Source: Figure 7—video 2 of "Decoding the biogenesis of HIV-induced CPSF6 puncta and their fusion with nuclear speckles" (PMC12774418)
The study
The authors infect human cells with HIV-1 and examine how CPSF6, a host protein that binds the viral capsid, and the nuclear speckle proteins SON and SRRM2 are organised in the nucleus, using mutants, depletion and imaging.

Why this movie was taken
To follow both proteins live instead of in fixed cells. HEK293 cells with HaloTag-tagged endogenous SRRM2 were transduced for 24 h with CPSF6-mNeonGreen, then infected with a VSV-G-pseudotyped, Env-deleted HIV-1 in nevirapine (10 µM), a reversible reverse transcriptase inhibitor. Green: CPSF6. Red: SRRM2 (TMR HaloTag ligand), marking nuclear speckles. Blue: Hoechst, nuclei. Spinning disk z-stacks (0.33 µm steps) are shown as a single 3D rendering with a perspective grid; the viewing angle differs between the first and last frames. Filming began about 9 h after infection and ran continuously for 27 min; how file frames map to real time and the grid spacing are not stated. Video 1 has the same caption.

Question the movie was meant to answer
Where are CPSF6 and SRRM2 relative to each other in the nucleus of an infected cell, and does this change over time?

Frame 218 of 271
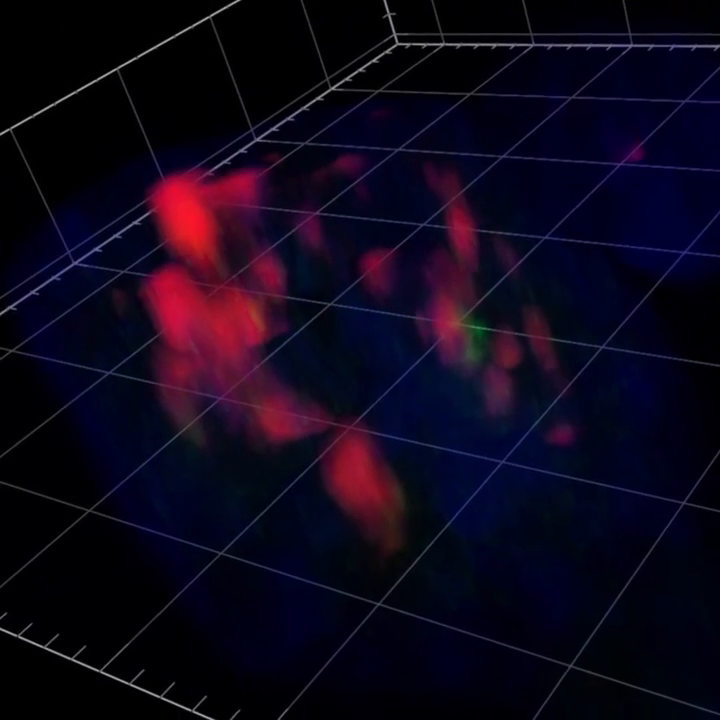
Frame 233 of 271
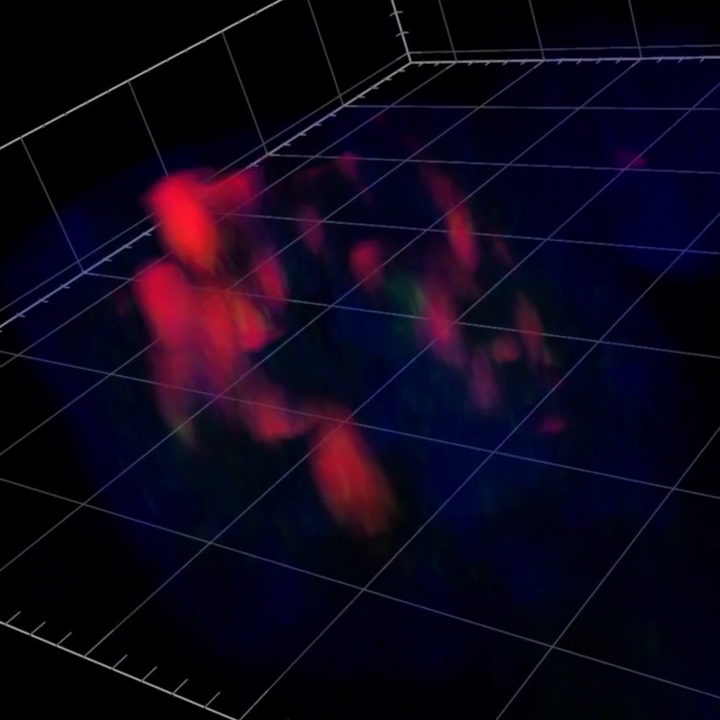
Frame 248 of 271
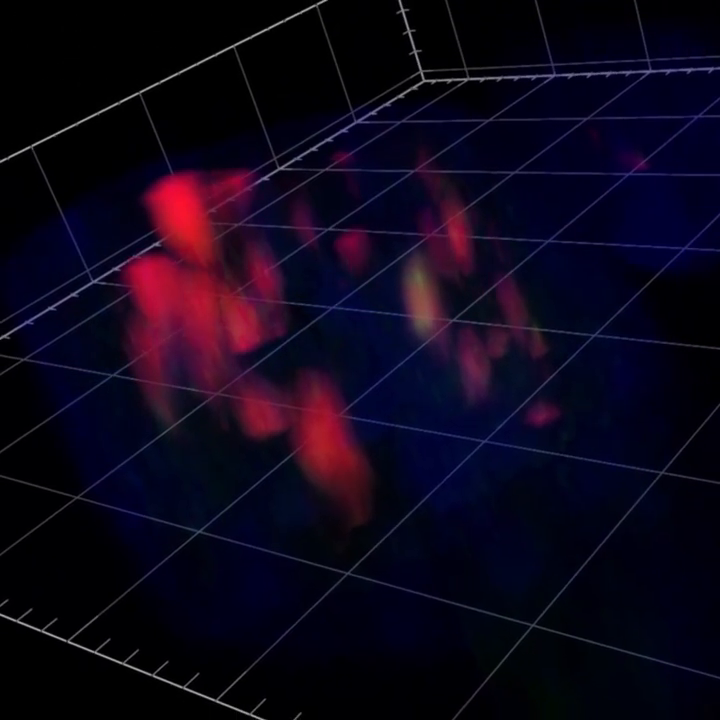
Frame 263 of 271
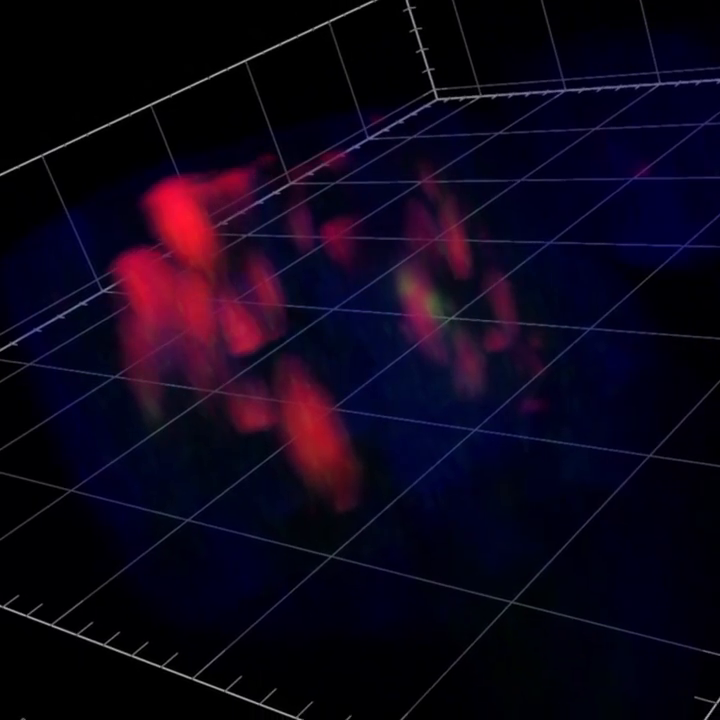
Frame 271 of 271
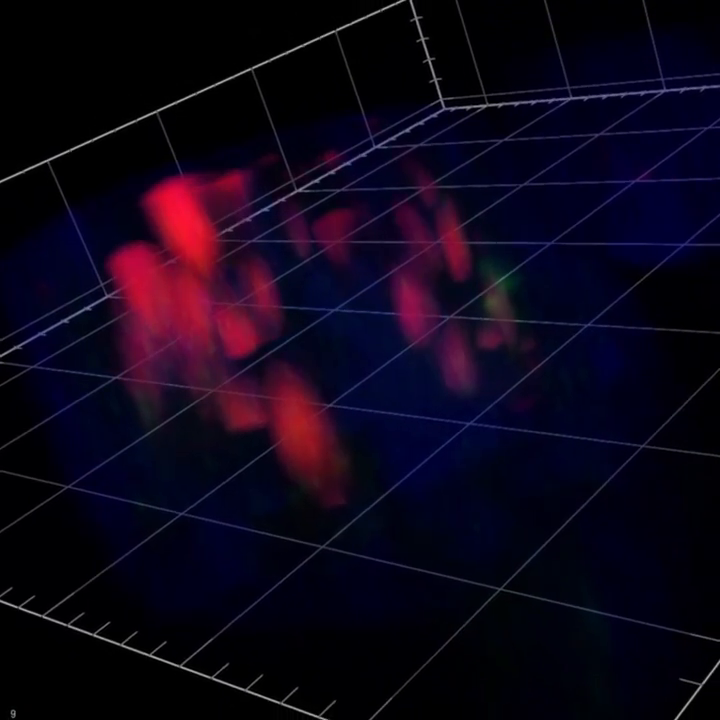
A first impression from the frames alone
CPSF6 assembly apparently leaves one speckle and reappears on another within one stack interval. At 255-263 CPSF6 lies on both flanks of one SRRM2 body. At 271 that body is almost purely SRRM2, and a CPSF6 patch of similar extent overlies a different speckle. Neighbouring speckles barely shift, so drift of the nucleus does not explain it. CPSF6-speckle association in infected cells is usually described as docking followed by retention. A reversible association with exchange between speckles would be a different behaviour. The abandoned SRRM2 body keeps a smooth oval outline with no visible hole, which argues against CPSF6 having replaced scaffold. The crossing is not seen, so CPSF6 dispersing and regathering, or a second focus becoming visible, remains possible. Only one final stack shows it.

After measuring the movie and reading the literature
CPSF6 focus leaves one speckle for another
In one HIV-infected cell, a cluster of the host protein CPSF6 that had settled against a nuclear speckle is, in the last image about a minute and a half later, gone from it and seen over a neighbouring speckle, so its attachment to the first was not a permanent fusion, although contact with the second is not proven.

Untested first: whether the CPSF6 patch in the final stack is the same object as before, whether it touches the second speckle in 3D, and whether it contains capsid. The rendered movie cannot settle these, and the one depth test possible did not show contact. Everything here is one focus in one cell.

HIV capsids gather CPSF6 into nuclear foci, which the source paper says form alone, migrate to speckles and undergo 'final fusion'. The first reader saw the focus leave its speckle at the end. That part is correct.

The file is 18 z-stacks, about 93 s apart by the figure's stamps. On the old SRRM2 body green/red goes 0.59, 0.31, 0.12 over the last three stacks, the last equal to bleed-through elsewhere (0.13), with SRRM2 constant (133, 131, 134). The neighbour rises from 0.25 to 0.83 after six stacks at 0.25-0.34. That plateau exceeds the reference, so a faint earlier CPSF6 coat is possible. The focus moves 71 px against speckles that shift about 4 px. One green component is present before and after, but with about 32% less total green.

Turning the camera within the final stack shows the green moving with the speckles and not with the floor grid. In y, however, it matches the old body (-0.65 against -0.68 px/frame) better than the new one (-0.95), whose estimate is itself unstable. Part of the green lies outside the new body. Lying beside it is therefore as likely as docking.

The focus had left once before: in stack 15 the old body was nearly bare (0.18) and in stack 16 recoated (0.59). So in 2 of 7 measured stacks this 'fused' body carried little or no CPSF6. The 'both flanks' look may be one focus imaged while moving (inference).

The paper does not report this. Its figure of this movie ends with CPSF6 on the old body; by eye that panel matches stack 17, one before the separation, though its stamp counted from zero would suggest the last stack.

Nearest in print, 5 of 31 uncoating cores left speckles undrugged after capsid loss (PMC13223229), while complexes otherwise move little without a capsid drug (PMC7360574). What is left as new is an undrugged CPSF6 focus leaving an SRRM2 body and next seen at another, n = 1. Video 1 gives no repeat.

I put real departure at 0.9, same focus at 0.65 and a full hop at 0.3. Raw z-stacks would settle contact; faster filming with labelled capsid would settle identity.

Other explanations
1) Same focus leaves the old body and lies free beside, in front of or behind the second body (0.35, as likely as a hop). For: upper lobe outside SRRM2, y parallax unlike the new body, free roaming in stacks 3-6. Against: red/green overlap of the lower lobe; x parallax similar.
2) First assembly disperses and CPSF6 regathers, or a second focus appears (0.25). For: crossing unseen, 32% less green, broader and dimmer patch, low green on the new body beforehand. Against: that low green does not rise in stacks 12-17; one focus before and after.
3) Motion during the slow stack and between colours (0.1 as the whole cause, likely contributor). The 'both flanks' look at 255-263 may be one moving focus. It would not leave the old body bare without real movement. Channel order is not given, so not testable.
4) Drift, camera turn, display scaling, bleaching, repeated frames (<0.05). Background green does fall (8.0 to 4.7 over stacks 12-18), but the loss is local and the gain is elsewhere.
5) Green at the floor depth and only projecting (<0.1): excluded by parallax against the floor grid.

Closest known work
Nearest, PMC13223229 (opened, passages): live cores and speckles; 5 of 31 uncoating cores left the speckle undrugged, after losing most capsid; capsid drugs cause CPSF6 loss and exit. Same: spontaneous exit from a speckle. Differs: tracks capsid, not a CPSF6 focus; no arrival at a second speckle in the passages read.
PMC7360574 (opened, passages): complexes show 'highly restricted motion' until PF74 causes long-range movement and exit; photoactivated CPSF6 stays with them. Differs: speaks against frequent undrugged exchange.
PMC11125723 (opened): long-lived CPSF6 puncta, no live imaging, stability of single puncta left open.
PMC13414663 (opened): review, condensates 'progressively coalesce' with speckles.
PMC12811339 (abstract opening only): capsid drugs displace capsids from speckles.
LEFT AS NEW: an undrugged CPSF6 focus leaving an SRRM2 body and seen next at another, n = 1.

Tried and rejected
Rejected as causes: drift, repeated frames, display scaling, bleed-through; green at floor depth. Tested and inconclusive: whether green and new body share a depth (x agrees, y does not). Searched for a repeat in video 1 by eye, none resolvable. Failed or partly unusable: a check (error), a check (optimiser stuck at zero for some blobs; used only for the spread of the new body's estimate), a check for frames 1-26 (picked red-speckle bleed-through). No micrometre values: no usable scale. Not runnable: raw-volume distances, capsid signal, uninfected or drug controls.

